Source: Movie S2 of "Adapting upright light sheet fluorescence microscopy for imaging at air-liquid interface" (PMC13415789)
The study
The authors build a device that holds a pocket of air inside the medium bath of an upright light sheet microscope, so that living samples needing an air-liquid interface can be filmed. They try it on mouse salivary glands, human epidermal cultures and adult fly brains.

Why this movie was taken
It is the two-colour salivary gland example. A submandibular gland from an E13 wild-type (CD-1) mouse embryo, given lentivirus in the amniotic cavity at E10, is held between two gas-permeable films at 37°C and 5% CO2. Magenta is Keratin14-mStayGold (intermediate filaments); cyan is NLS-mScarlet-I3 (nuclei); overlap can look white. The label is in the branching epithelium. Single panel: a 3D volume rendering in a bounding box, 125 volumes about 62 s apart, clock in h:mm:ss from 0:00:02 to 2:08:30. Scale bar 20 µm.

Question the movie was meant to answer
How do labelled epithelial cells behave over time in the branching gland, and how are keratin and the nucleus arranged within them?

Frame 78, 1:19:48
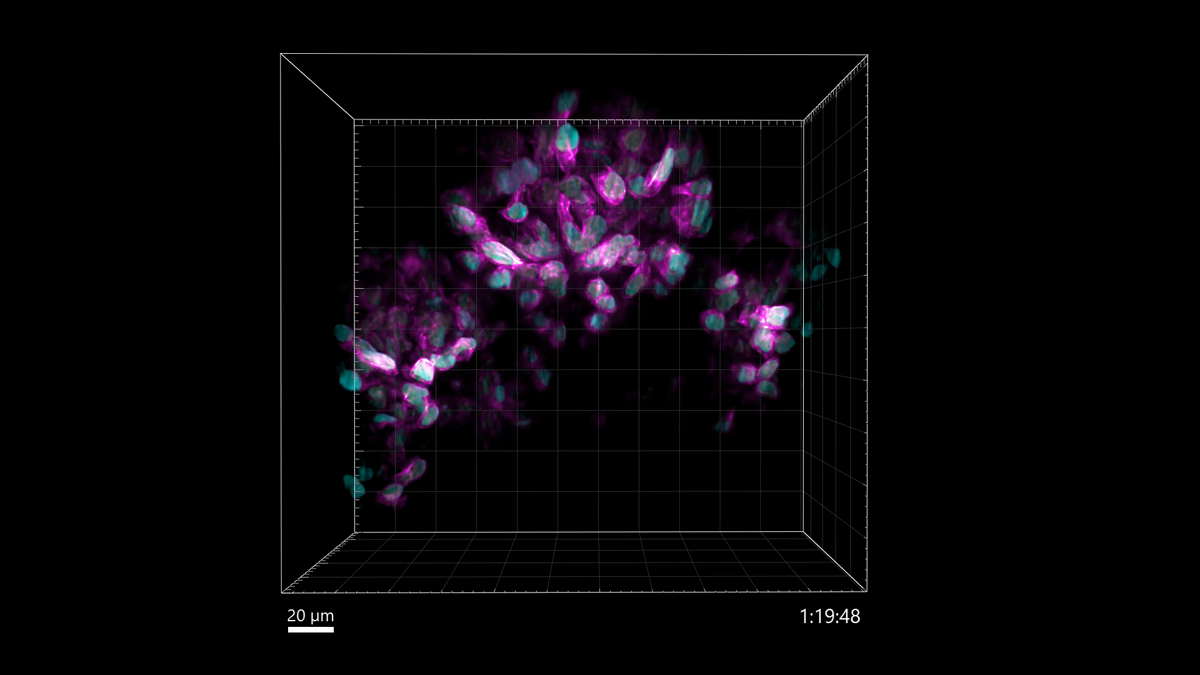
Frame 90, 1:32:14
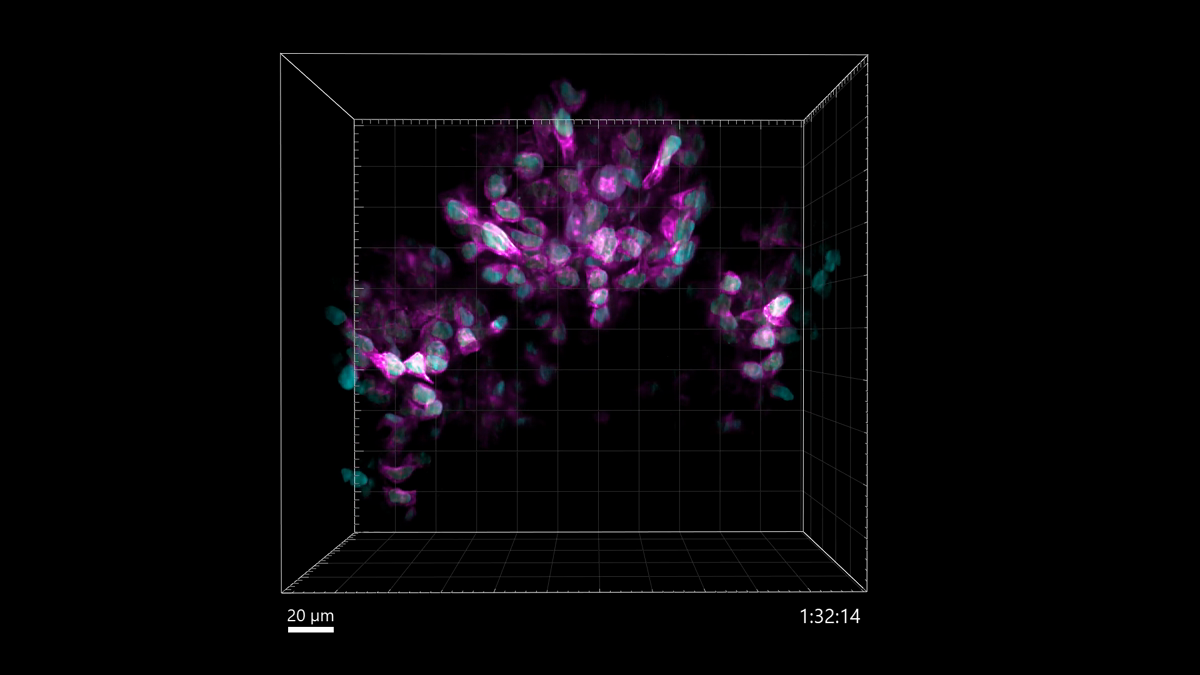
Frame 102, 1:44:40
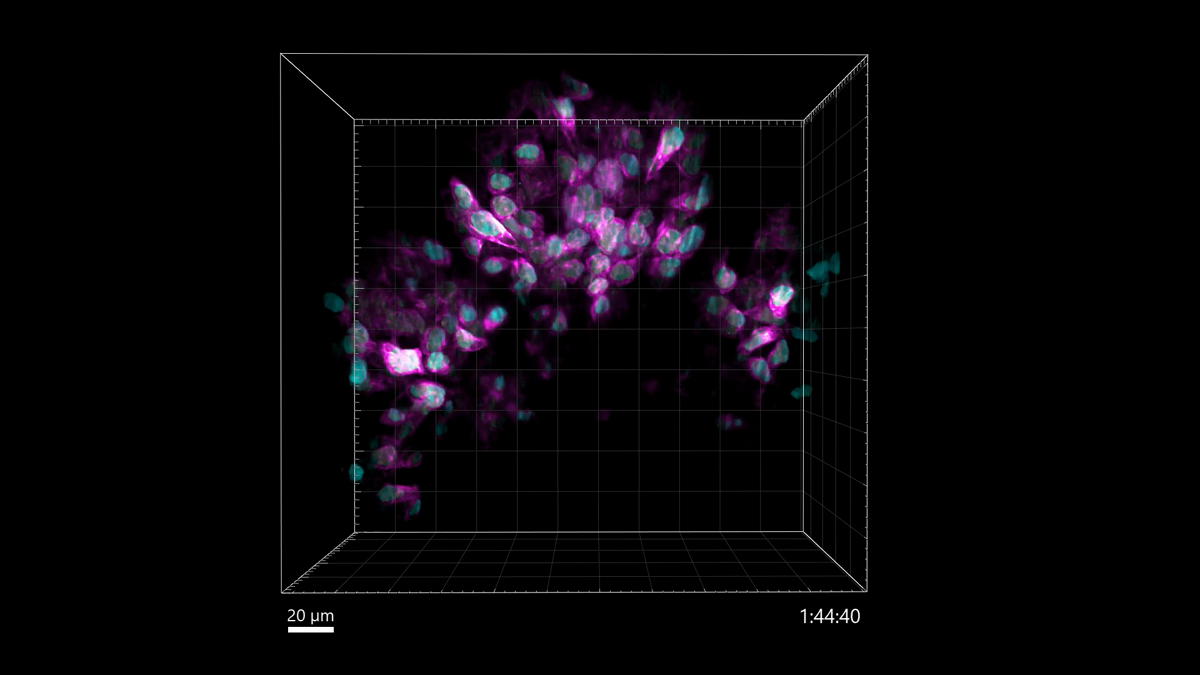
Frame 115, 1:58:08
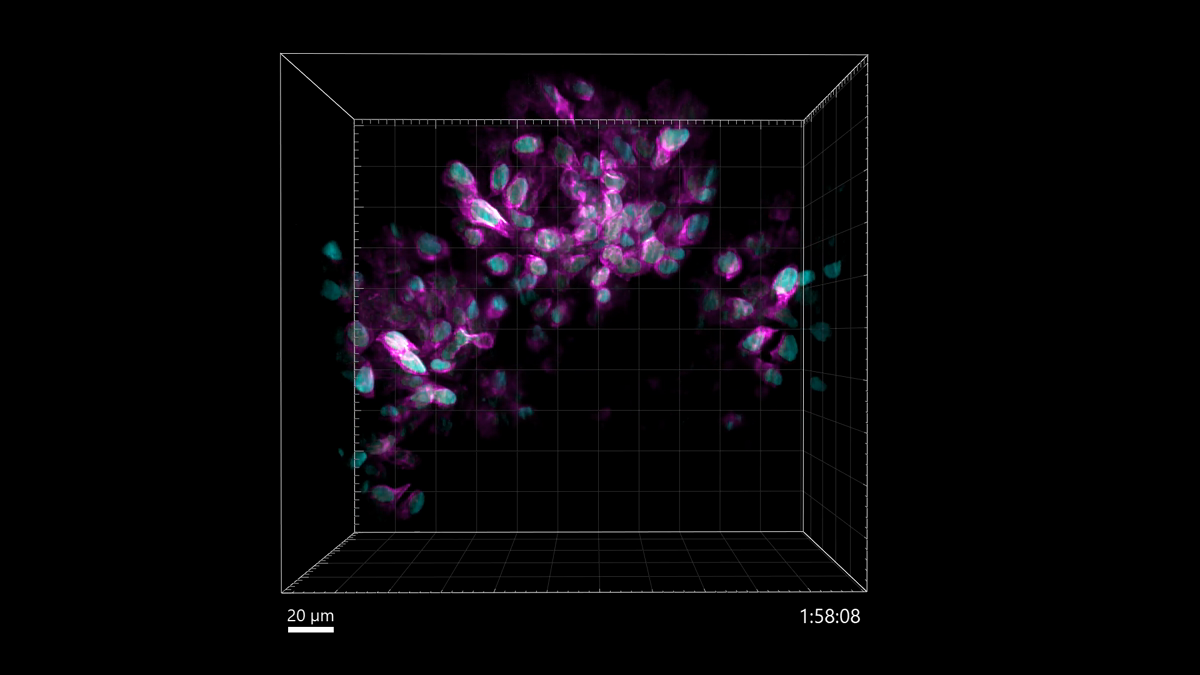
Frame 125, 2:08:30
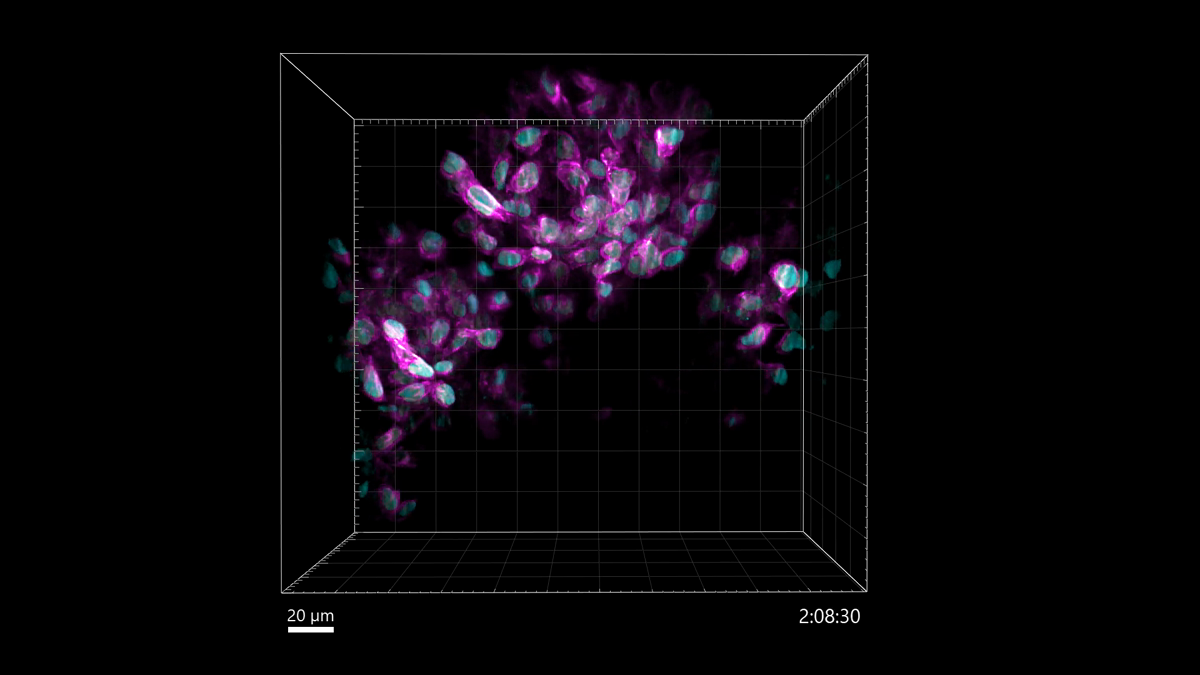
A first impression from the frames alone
A cell builds a keratin-lined neck and bulb before its nucleus squeezes through into the bulb. Frames: a keratin neck ending in a hollow bulb exists before the nucleus enters. From about 1:57 to 2:06 an intact nucleus about 7 µm across threads the neck, stretches to about 19 µm and rounds up inside the bulb, leaving keratin in the empty neck. Inference: the cell may prepare and anchor a destination and then translocate its nucleus, a two-step movement resembling nucleokinesis in migrating neurons. The keratin could guide the nucleus, resist it or squeeze it from behind.

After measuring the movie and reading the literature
Nucleus threads a neck into a keratin-lined pocket
In a growing mouse salivary gland, one epithelial cell pushes out a keratin-lined pocket with no nucleus in it, and its nucleus then squeezes through a narrow neck to fill the pocket within about ten minutes, leaving most of the keratin behind it.

What cannot be tested here comes first. There is no membrane label, no second viewing angle and no perturbation, so cell identity rests on continuity, and cause is open.

Late in the movie, one epithelial cell at the edge of the left-hand bud does what the first reader described. From about frame 92 it pushes a nucleus-free extension into the gap facing the main bud. By frames 111-113 the extension has a neck and a hollow round end: a keratin rim about twice as bright as its core, with almost no nuclear signal inside. Between 1:56 and 2:06 the nucleus threads the neck. It stretches from 7.3 to 18.7 µm, has a waist of about 2-3 µm, and rounds up about 10.8 µm away in the former bulb. Its rendered signal is similar before and after, though higher in mid-passage. Neighbours barely drift. A nucleus left behind looks like a separate, dimmer neighbour seen from frame 106, although automatic tracking failed while the two touched.

The mechanism is only partly supported. A pocket is ready before the nucleus comes, but the early extension is a broad cone. The neck sharpens only one to three minutes before entry, so neighbours or the squeeze itself may make it. Anchoring, guidance, resistance and pushing are untested.

Keratin polarity can be counted. The source paper says keratin generally trails the nucleus in confined passages, illustrated with another cell. I measured the share of keratin ahead of the nuclear centroid in three elongating cells. In the focal cell it is 70-86% at frames 112-116 and 5-26% after passage, at every threshold tried. In the authors' cell it goes from 56-63% to 13-32%, a weak lead. In a main-bud cell it is 6-29% throughout. So trailing is the end state in three of three, as the authors say; a clear lead before entry occurs in one of three, and an empty bulb in one of three. This is an exception, not a rule.

Nuclear squeezing is well known. Dilation, nuclear elongation and entry is the classic sequence of cortical neurons, and the nearest paper I opened calls that dilation neuron-specific. Stretched epithelia also squeeze nuclei out of keratin cages. What is left as new is one gland epithelial cell that looks like the neuronal sequence, with keratin reversing sides. My searches reach only open papers. I rate it a real, well-resolved single example of a known kind. Next test: a sparse membrane label with keratin and nucleus, scoring many transits with and without myosin inhibition.

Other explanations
1. Ordinary confined migration, protrusion first and nucleus as slow cargo, with no special preparation. For: the paper says squeezing is common here; bulb in only 1 of 3 cells; neck forms almost together with entry. Not excluded; the default, about 70%.

2. The bulb belongs to another cell. For: no membrane label. Against: keratin is continuous, the bulb grows from the soma, and the nucleus fills it. 5%.

3. Rotation of a bent cell in depth. For: one rendered view only. Against: a waist that passes from front to rear of the nucleus, keratin left in the emptied neck, still neighbours. 4%.

4. Division or tearing, leaving a piece at lower left. For: a nucleus remains there after frame 123; watershed could not follow it while the two touched, and its measured signal is higher after separation. Against: by eye it is a separate dimmer ellipsoid from frame 106 (a check picture), and the migrating nucleus ends with as much signal as it began. 4%.

5. Overexpressed Keratin14-mStayGold alters keratin layout in a bright cell. Cannot be excluded; it would affect keratin claims, not the nuclear passage.

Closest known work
Nearest, opened: PMC5532600 (passages). Migrating cortical neurons form a dilation, the nucleus elongates, enters and replaces it; the review says this structure is not found in other migrating cell types. Same sequence; differs in cell type and has no keratin. Left as new: a look-alike in one gland epithelial cell, with keratin going from mostly ahead to mostly behind.

PMC13415789 (source, passages and Fig. 2): squeezing and trailing keratin in another cell; no bulb, no leading keratin.

PMC13558057 (passages): stretched epithelia, nucleus squeezed out of its keratin cage. Differs: stretched monolayer, exit along z, no migration.

PMC12867410 (review passages): nuclear piston, rear actomyosin push, dynein pull; no keratin match in the passages returned.

PMC13743076 (keyword passages): keratinocytes through 3 µm pores; no nucleus-keratin sequence in those passages.

Openings only, not opened: PMC10617605, PMC11338266, PMC5293275, PMC7067805. PMC5248932 (nuclear piston) could not be opened.

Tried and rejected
Generality: the keratin-share test on two further cells gave one weak match and one clear non-match, so a general 'keratin leads, then trails' claim is dropped. Watershed tracking of the neighbour nucleus failed while the nuclei touched. Automatic keratin neck width was contaminated by overlapping cells and is not used. A by-eye search of the main bud, right-hand area and the bright pair at left found no second clear empty bulb; it was not exhaustive. The three cells were chosen by eye as elongating, not sampled at random. Drift and duplicate frames were checked and not favoured.

